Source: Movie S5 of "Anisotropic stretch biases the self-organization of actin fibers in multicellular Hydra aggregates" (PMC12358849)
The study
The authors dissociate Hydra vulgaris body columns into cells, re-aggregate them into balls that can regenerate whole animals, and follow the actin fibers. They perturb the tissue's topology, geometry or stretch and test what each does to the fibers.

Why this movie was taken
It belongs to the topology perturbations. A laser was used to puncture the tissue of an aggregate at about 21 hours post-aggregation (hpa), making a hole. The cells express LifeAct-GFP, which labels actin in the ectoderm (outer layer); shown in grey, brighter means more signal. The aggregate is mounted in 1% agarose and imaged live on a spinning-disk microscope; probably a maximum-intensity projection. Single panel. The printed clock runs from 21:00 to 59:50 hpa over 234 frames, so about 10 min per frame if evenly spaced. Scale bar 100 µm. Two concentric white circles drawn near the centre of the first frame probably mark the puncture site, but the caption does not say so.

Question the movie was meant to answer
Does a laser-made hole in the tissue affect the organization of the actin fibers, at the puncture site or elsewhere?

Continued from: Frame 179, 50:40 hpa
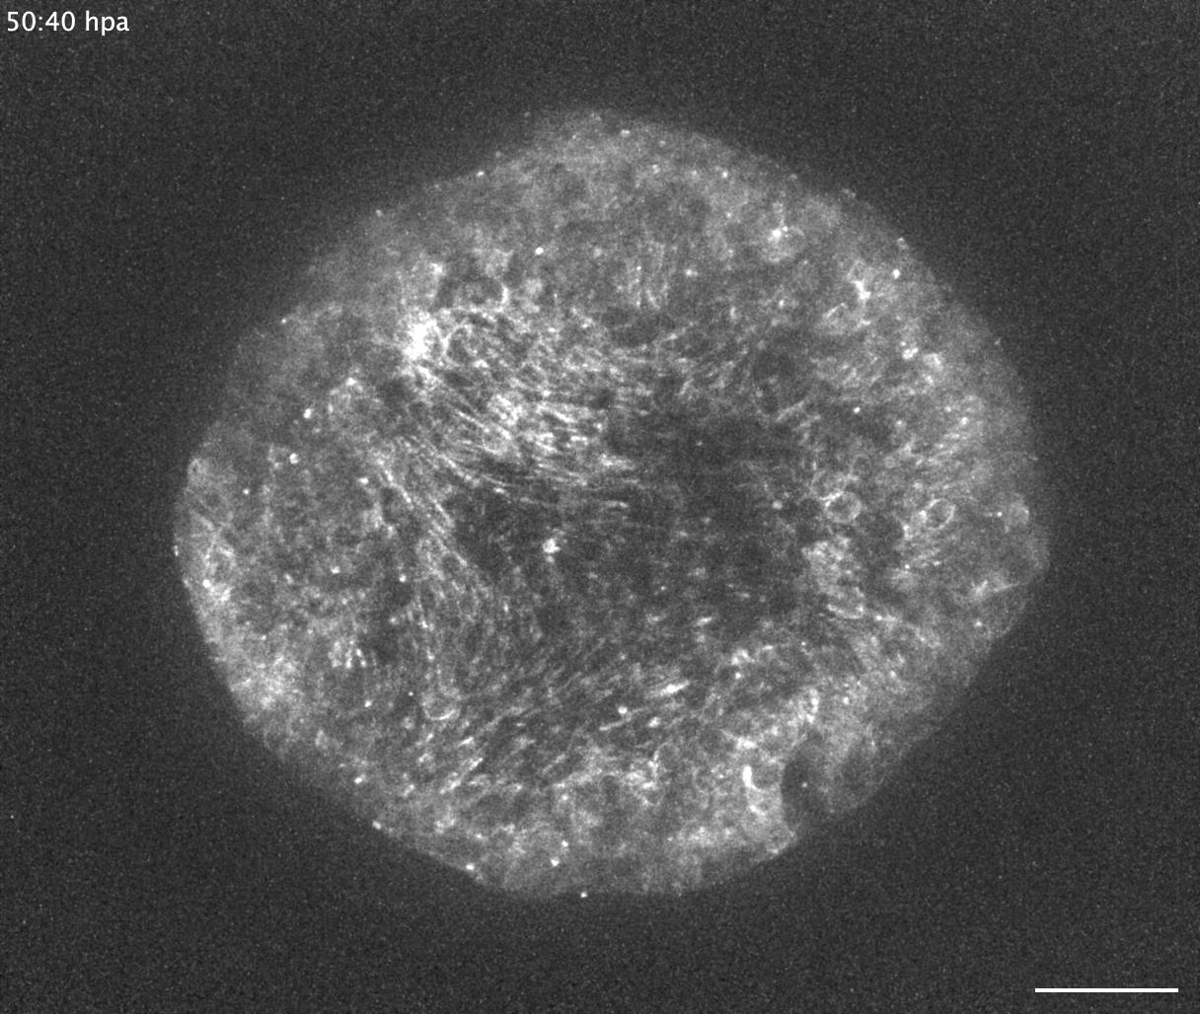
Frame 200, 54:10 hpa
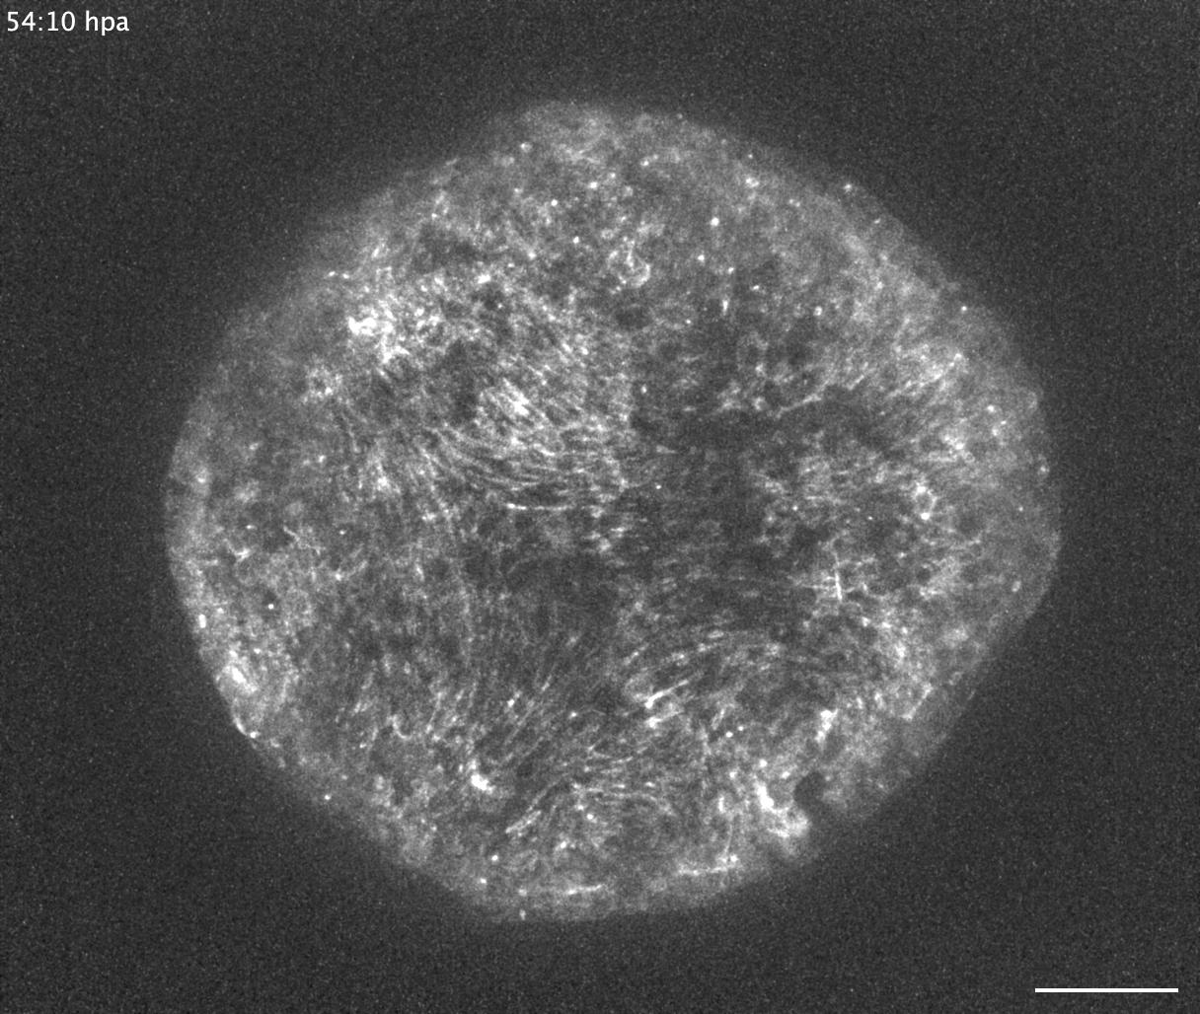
The ectodermal myonemes are extending into the fiber-poor core, so fibers now surround a smaller gap at its lower left. From about 51:50 the oblique set to the left gives way to fainter, steeper strands along the core's lower-left side, and these lengthen through 53:40. Above, strands sweep in shallow arcs; below, separate sets by 54:10 run steeply on one side and arch over on the other. New assembly and alignment with neighbors could produce this over hours, though tissue flow or focus may contribute.

Three curved families facing this sparse gap resemble a threefold, minus-one-half defect. A similar arrangement was present in this part of the tissue before the second collapse, so the defect is probably persisting and becoming better defined, not newly formed from the aster-like pattern, which lay farther right and has not returned. Blurry fibers on the far side keep this tentative.

The shell gains about 8% in area without collapsing and remains smaller than before either rupture. The cleft narrows to a small pit. Ring-outlined cells at the core's upper edge at 53:00 are gone by 53:40, perhaps after division or shedding. The defect cannot be traced to the puncture.

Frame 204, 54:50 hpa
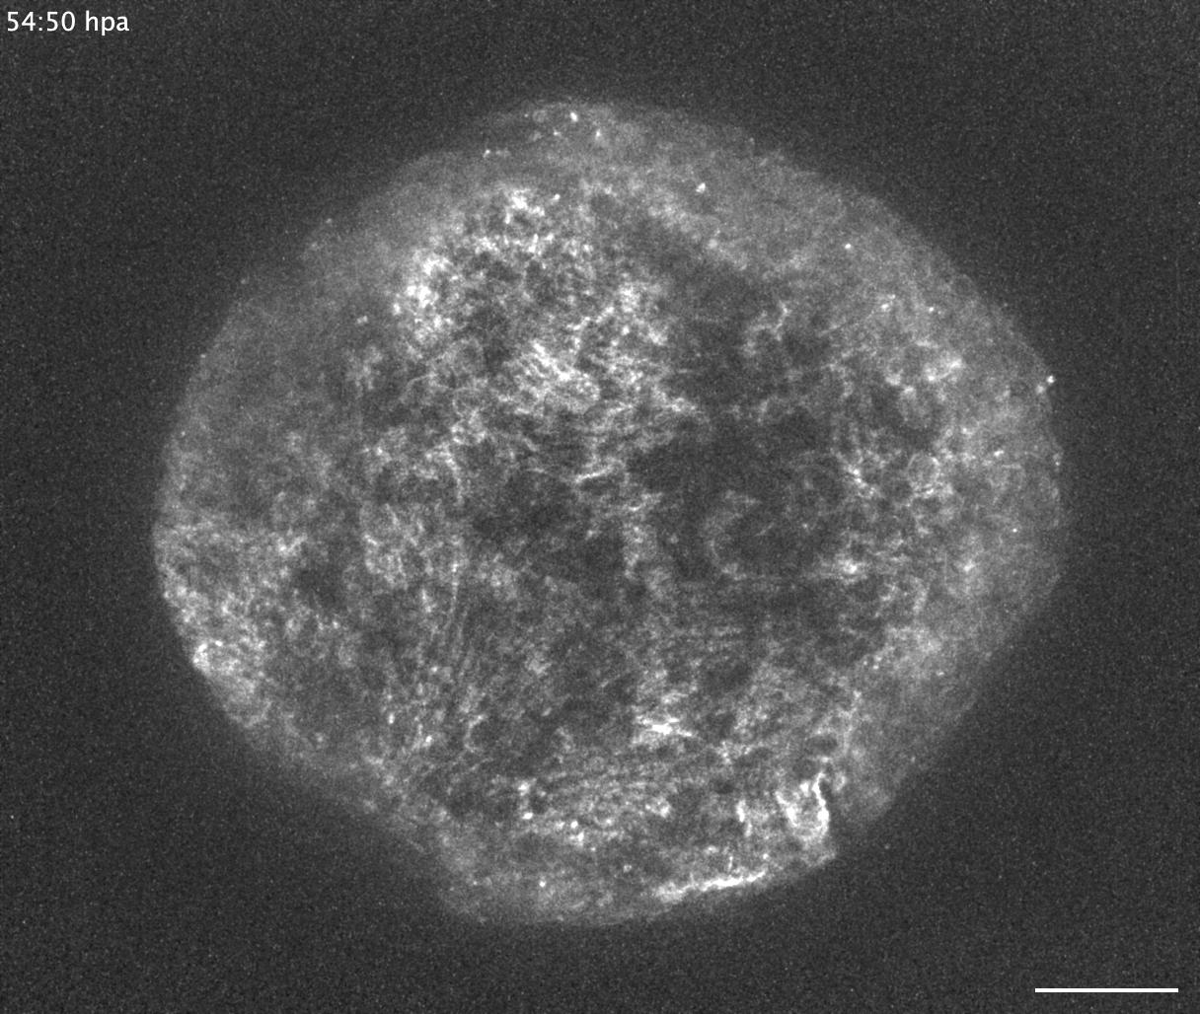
The ectodermal myonemes have again become hard to resolve within about twenty minutes, probably because the tissue contracted and folded rather than because the fibers came apart. Through 54:30 the arcs above the sparse core and the arched sets below it stayed sharp. They blurred at 54:40, and by 54:50 mesh and ragged actin clumps had replaced most of them, with only faint strands left at the lower left and below the core.

The dense patch at the upper left moved roughly 35 µm while the left and lower-right margins edged outward. Opposing movements argue for local deformation over rotation of the whole ball, though a shift in imaged depth may add to the blur. LifeAct-GFP also brightened around the marginal pit, and the lower-left outline became indented.

The shell did not deflate; its area held or rose slightly. Similar losses preceded both ruptures, but those at 41:00 and 43:30 led to none, so this one does not guarantee failure. The tentative threefold defect cannot be tested while its fibers are obscured.

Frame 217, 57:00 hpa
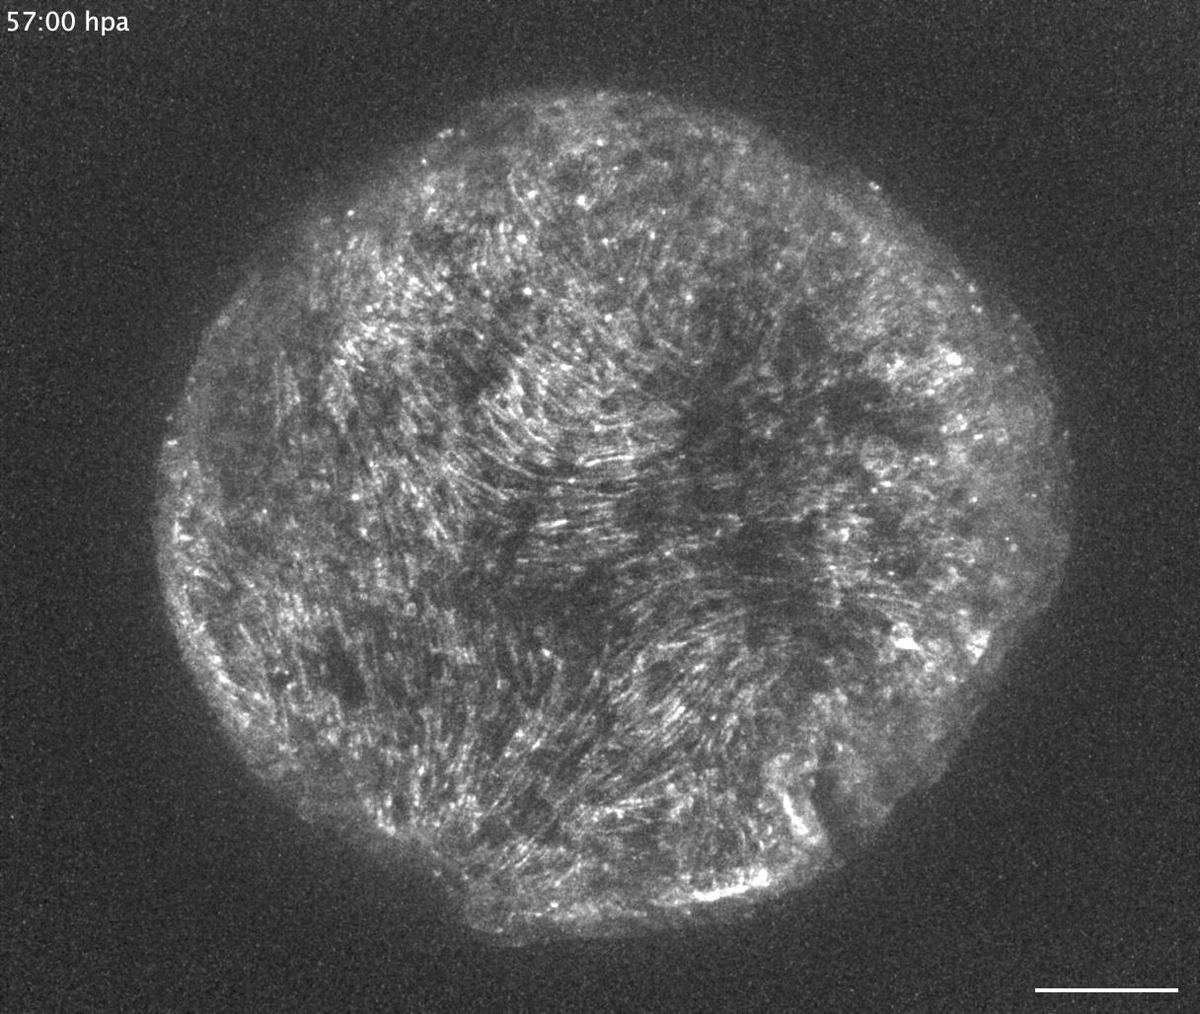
The ectodermal myonemes survived the apparent loss and soon showed again in much the same pattern, so they were hidden or distorted rather than dismantled. Parallel strands were sharp by 55:10, dissolved into mesh at 56:20 and returned by 56:40. In both episodes the textured area drew inward, leaving a broad hazy rim while the shell's outline barely changed. Brief contraction that buckles the fiber layer fits this, as does a temporary change in imaged depth. With no collapse after either, these losses look recurrent and weaken my suggestion that they trigger rupture.

The threefold, minus-one-half defect gains support. Steep fibers pass left of a sparse gap, an arc bends above it into side-to-side strands, and another arches below; on the right, these last two run nearly parallel. Fibers from the left and above also point toward a second dim patch farther right, perhaps another defect, but its right side remains mesh-like. The marginal notch persists, and neither feature can be traced to the puncture.

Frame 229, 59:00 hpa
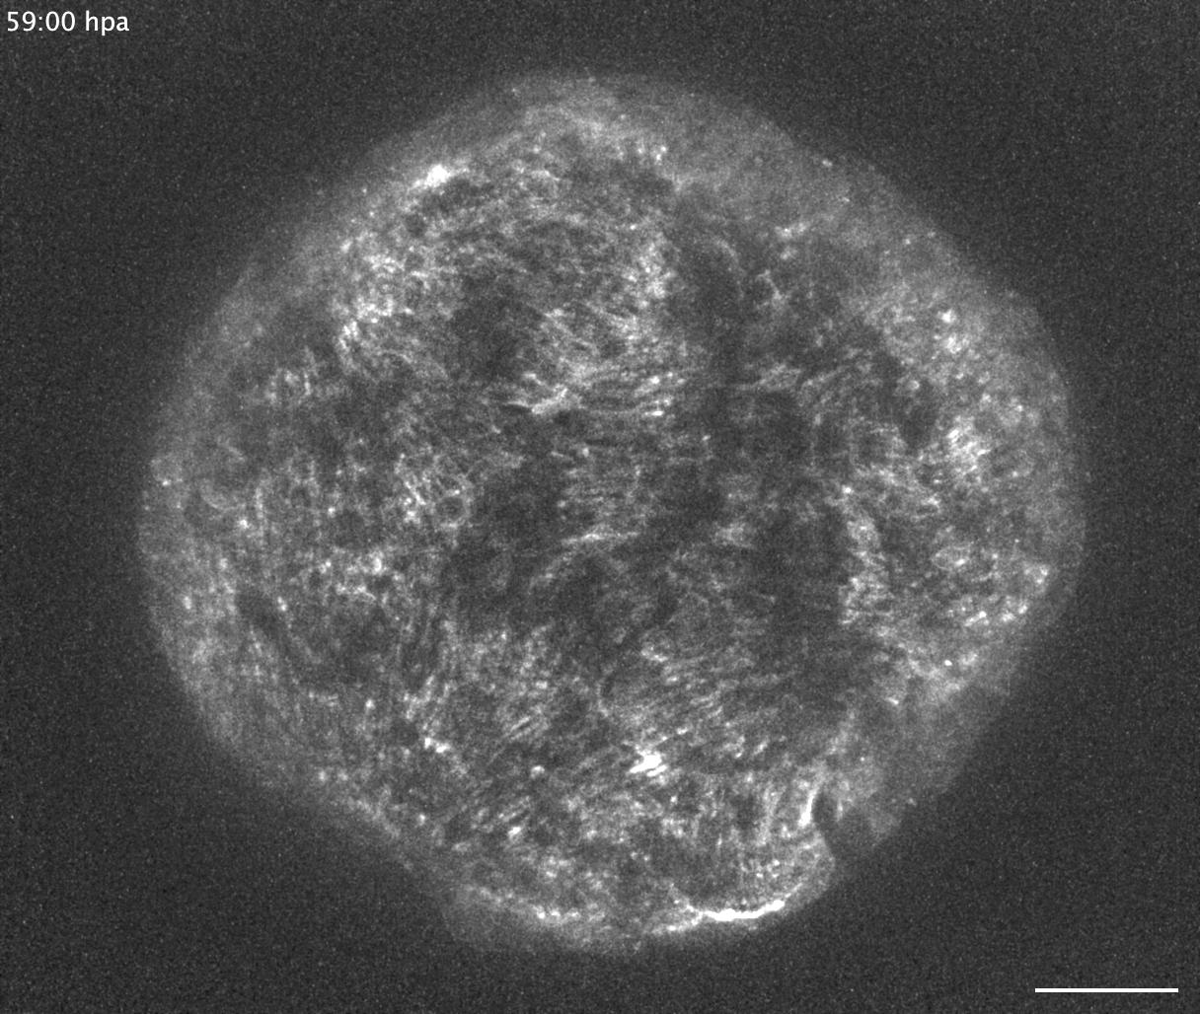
The ectodermal myonemes kept a stable pattern for nearly two hours, then became hard to resolve once more. Until 58:50 steep fibers to the left, the bend above and the oblique sets below persisted around the sparse gap, supporting the threefold, minus-one-half defect. Around 57:40 faint curved strands crossed part of the second dim patch, and short side-to-side strands sharpened on its right, so it may be thinly fibered tissue rather than another defect.

By 59:00, within ten minutes, mesh and short, ragged pieces replaced most long strands and a hazy rim broadened. The dense upper-left patch shifted by about 45–60 µm over the same ten minutes. Contraction buckling the fiber layer remains likely, though the outline widened slightly, so flattening or a depth shift could contribute.

The shell gained roughly 6% in area, to about 665 × 620 µm. It is now slightly larger than at the second rupture, though smaller than at the first, yet it has not collapsed. Ring-outlined cells appeared briefly, perhaps dividing or being shed. The notch persists, and nothing links this defect to the puncture.

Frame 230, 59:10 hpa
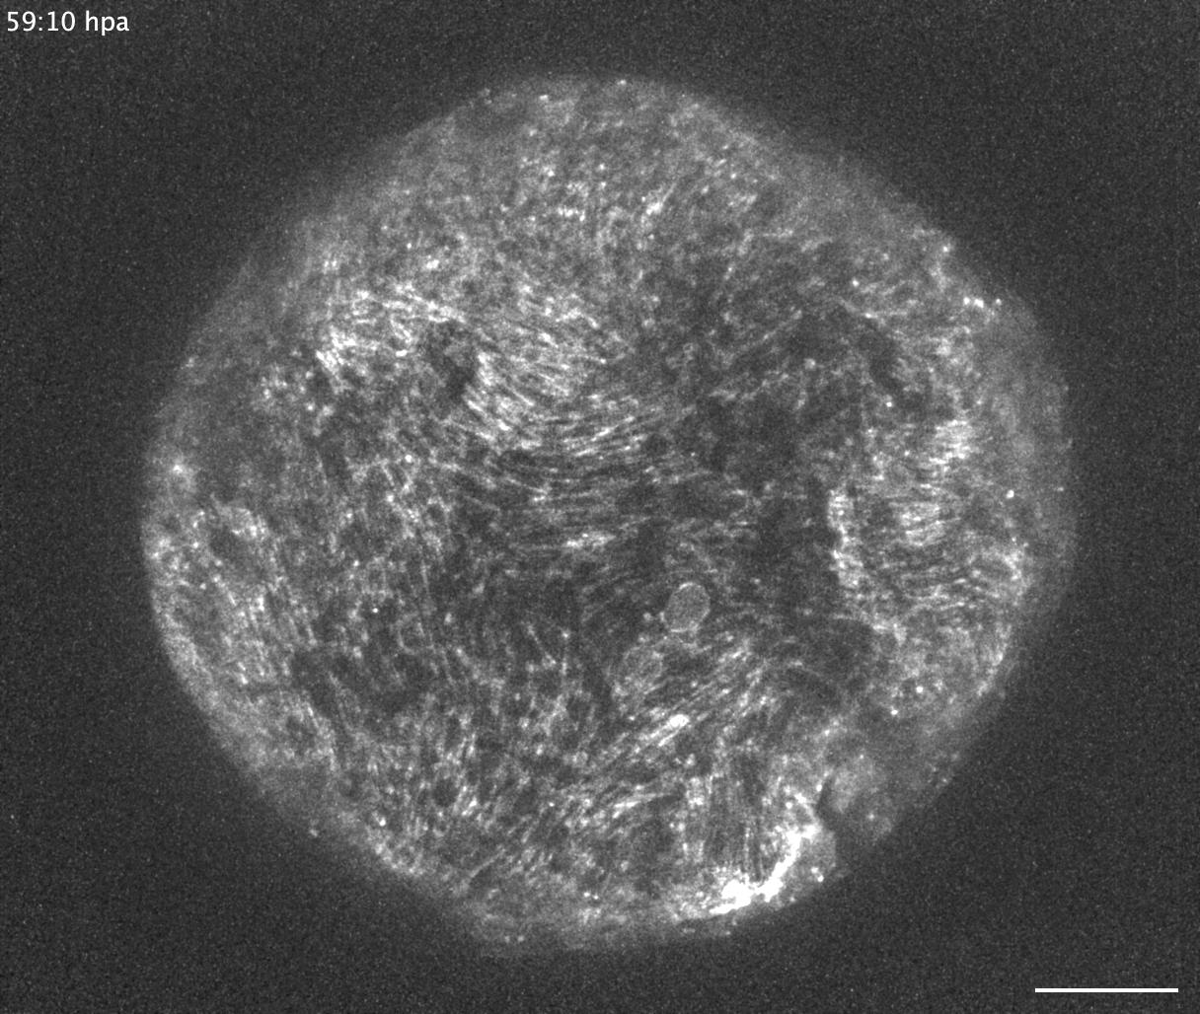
The ectodermal myonemes have come back into view within ten minutes, too fast for the array to have been rebuilt, so the loss at 59:00 was another temporary one. Long parallel strands again bend from oblique to side-to-side above the sparse gap, steep strands run to its left, and oblique sets lie below, much as before. Fine actin texture again reaches closer to the margin, replacing part of the hazy rim. A contracted fiber layer relaxing fits this, although a return to the imaged depth would look similar.

The shell narrowed only slightly, to about 650 × 610 µm, so being near the earlier rupture size with obscured fibers did not lead to collapse here.

Surviving this disturbance supports the tentative threefold, minus-one-half defect. Two ring-outlined cells about 30 µm across now lie beside the gap, perhaps rounding to divide or being shed. LifeAct-GFP has brightened and thickened beside the persistent notch, probably from local contraction or folding; nothing ties it to the puncture.

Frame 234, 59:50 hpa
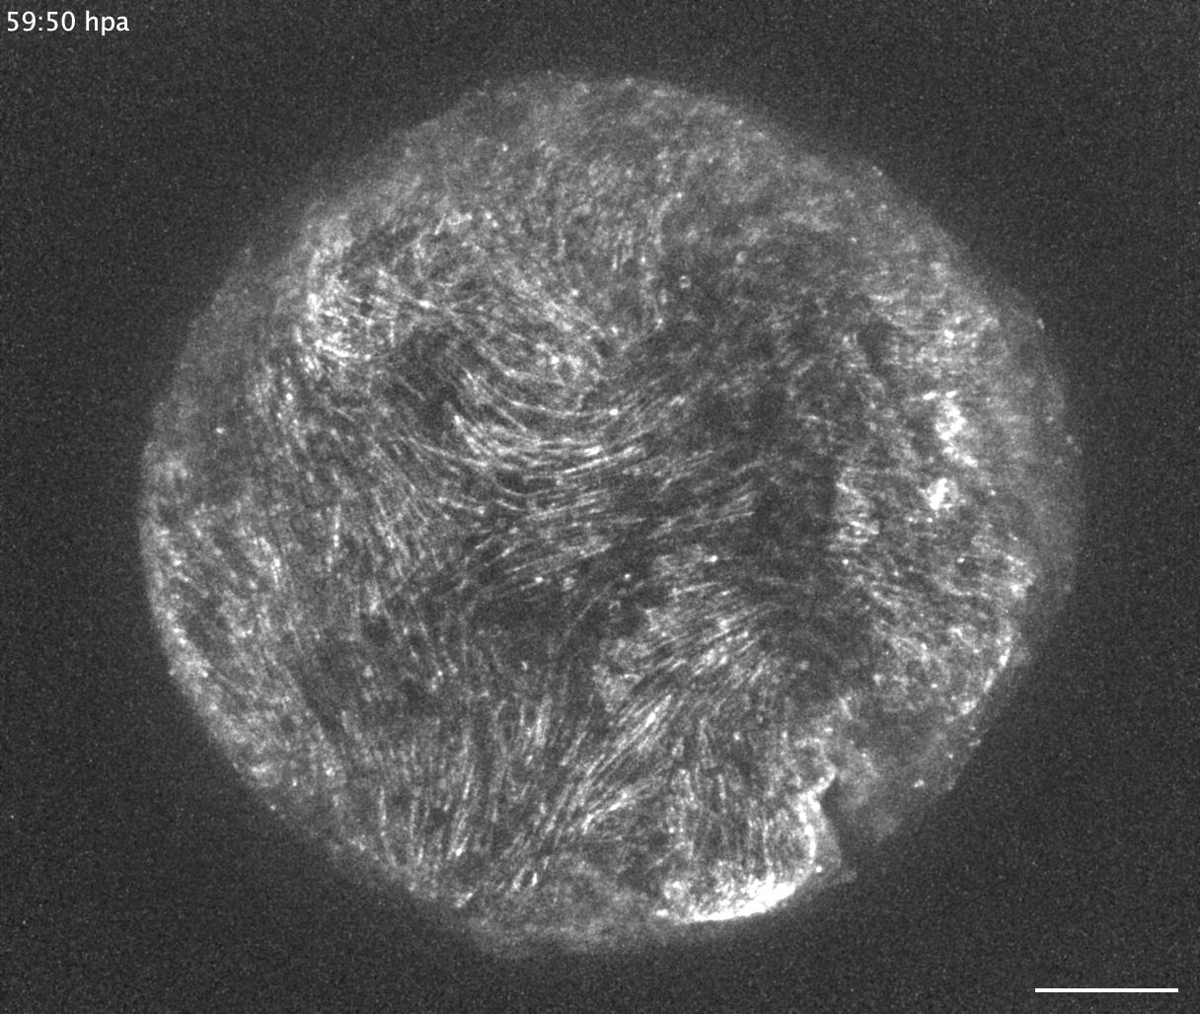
The ectodermal myonemes end the movie as the best-resolved array so far, with the same strands sharpening over forty minutes while the shell stays near 660 × 615 µm. Continued relaxation after the 59:00 disturbance, or better focus, explains this speed better than new assembly. Steep fibers pass left of the sparse gap, long strands bend above it, and an oblique fan lies below. This is the clearest view yet of a threefold, probably minus-one-half defect.

The two ring-outlined cells beside the gap become a row of four smaller ones, about 25 µm across, by 59:20. The upper two stay joined by a bright contact, and all four fade from 59:40. That favors division, with daughters flattening back into the epithelium, over shedding.

The notch persists and the shell has not ruptured again. The aggregate resealed and built long-range order, with no lasting fiber ring traceable to the puncture. Unpunctured LifeAct-GFP aggregates in the same study also gain aligned fibers by about 28–34 hpa, but they were mounted or imaged differently, so subtler effects cannot be excluded.

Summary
Hydra cells in an aggregate rebuild a closed epithelial shell whose ectodermal cells form basal contractile fibers (myonemes) and align them with their neighbours. At 21:00 hpa, LifeAct-GFP showed only mesh and short streaks. By 21:10 the shell had lost about a quarter of its projected area, probably because the puncture released cavity fluid. The dark cleft near the site was gone by 21:20; the shell then rounded up and swelled again from about 23:40, implying that it had resealed.

Parallel fibers appeared around 28:30–30:10 and joined into a long array by 33:10–34:40, leaving a broad fiber-poor area. At 38:20 and 46:10 the fibered tissue compacted and this area stretched, and within ten minutes the shell deflated by about 22% and 26%. Contraction of an inflated shell followed by rupture fits this sequence, though no opening was visible. Fibers reappeared within about an hour and a half, too fast for complete rebuilding.

From about 42:00 fibers pointed toward the fiber-poor core in an aster-like way, while three families met around a separate gap at its lower left, probably a threefold, minus-one-half defect. The inward-pointing order was lost after the second deflation, but the threefold pattern was still found afterwards and became clearer through several brief losses of visibility until 59:50.

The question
The movie answers partly. The hole did not prevent myonemes from forming or aligning over long distances, and it left no lasting ring of fibers that I can trace to the puncture. Frames 21:00 and 21:10 show little order before or just after wounding; 34:40 and 59:50 show long arrays formed after apparent resealing. A transient actin focus with radiating strands (22:50–23:40), some 80 µm from where the cleft had been, could be local wound closure, but its identity is uncertain.

Because the hole probably closed hours before fibers aligned, the movie tests a brief wound better than a lasting change in topology. Unpunctured LifeAct-GFP aggregates in the same study (movies S2 and S10) also gain aligned fibers by about 28–34 hpa, and the one in S10 also collapses, so neither alignment nor collapse needs a puncture. They were mounted or imaged differently, the site could not be tracked and the far side is unseen, so subtler local or distant effects remain possible.

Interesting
1. Before both spontaneous deflations the fiber-poor area enlarged by more than half within twenty minutes while the shell's outline held. In regenerating Hydra fragments, fiber contraction focuses strain at gaps in the pattern and rupture follows there (PMC11925399). Confidence is moderate for contraction and rupture, low for the site. A fixed size threshold looks unlikely: the second failure came at an area 8–9% smaller than the first, and the shell ended slightly larger than at the second, intact. Cavity dye with fast imaging, with and without blocked contraction, could test this.

2. Fibers also dissolved into mesh and returned without any collapse, at 41:00, 43:30, 54:50, 56:20 and 59:00, usually within ten to thirty minutes and in much the same pattern. Contraction may buckle the layer without dismantling it. I am fairly confident that the fibers persist, but less so about contraction, because imaged depth may change. Full z-stacks with calcium imaging would separate these.

3. A marginal notch deepened by about 30:50 from an indentation already present at 21:00, just after an actin ring beside it condensed, and it persisted to 59:50 with bright LifeAct-GFP at its edge. Its presence before the puncture favors a fold between lobes over a wound, but a recurrent leak site or an early body feature such as a mouth or foot remains possible. Confidence in any of these is low. Cavity dye would reveal leakage; head and foot markers, followed through regeneration, would test its fate.

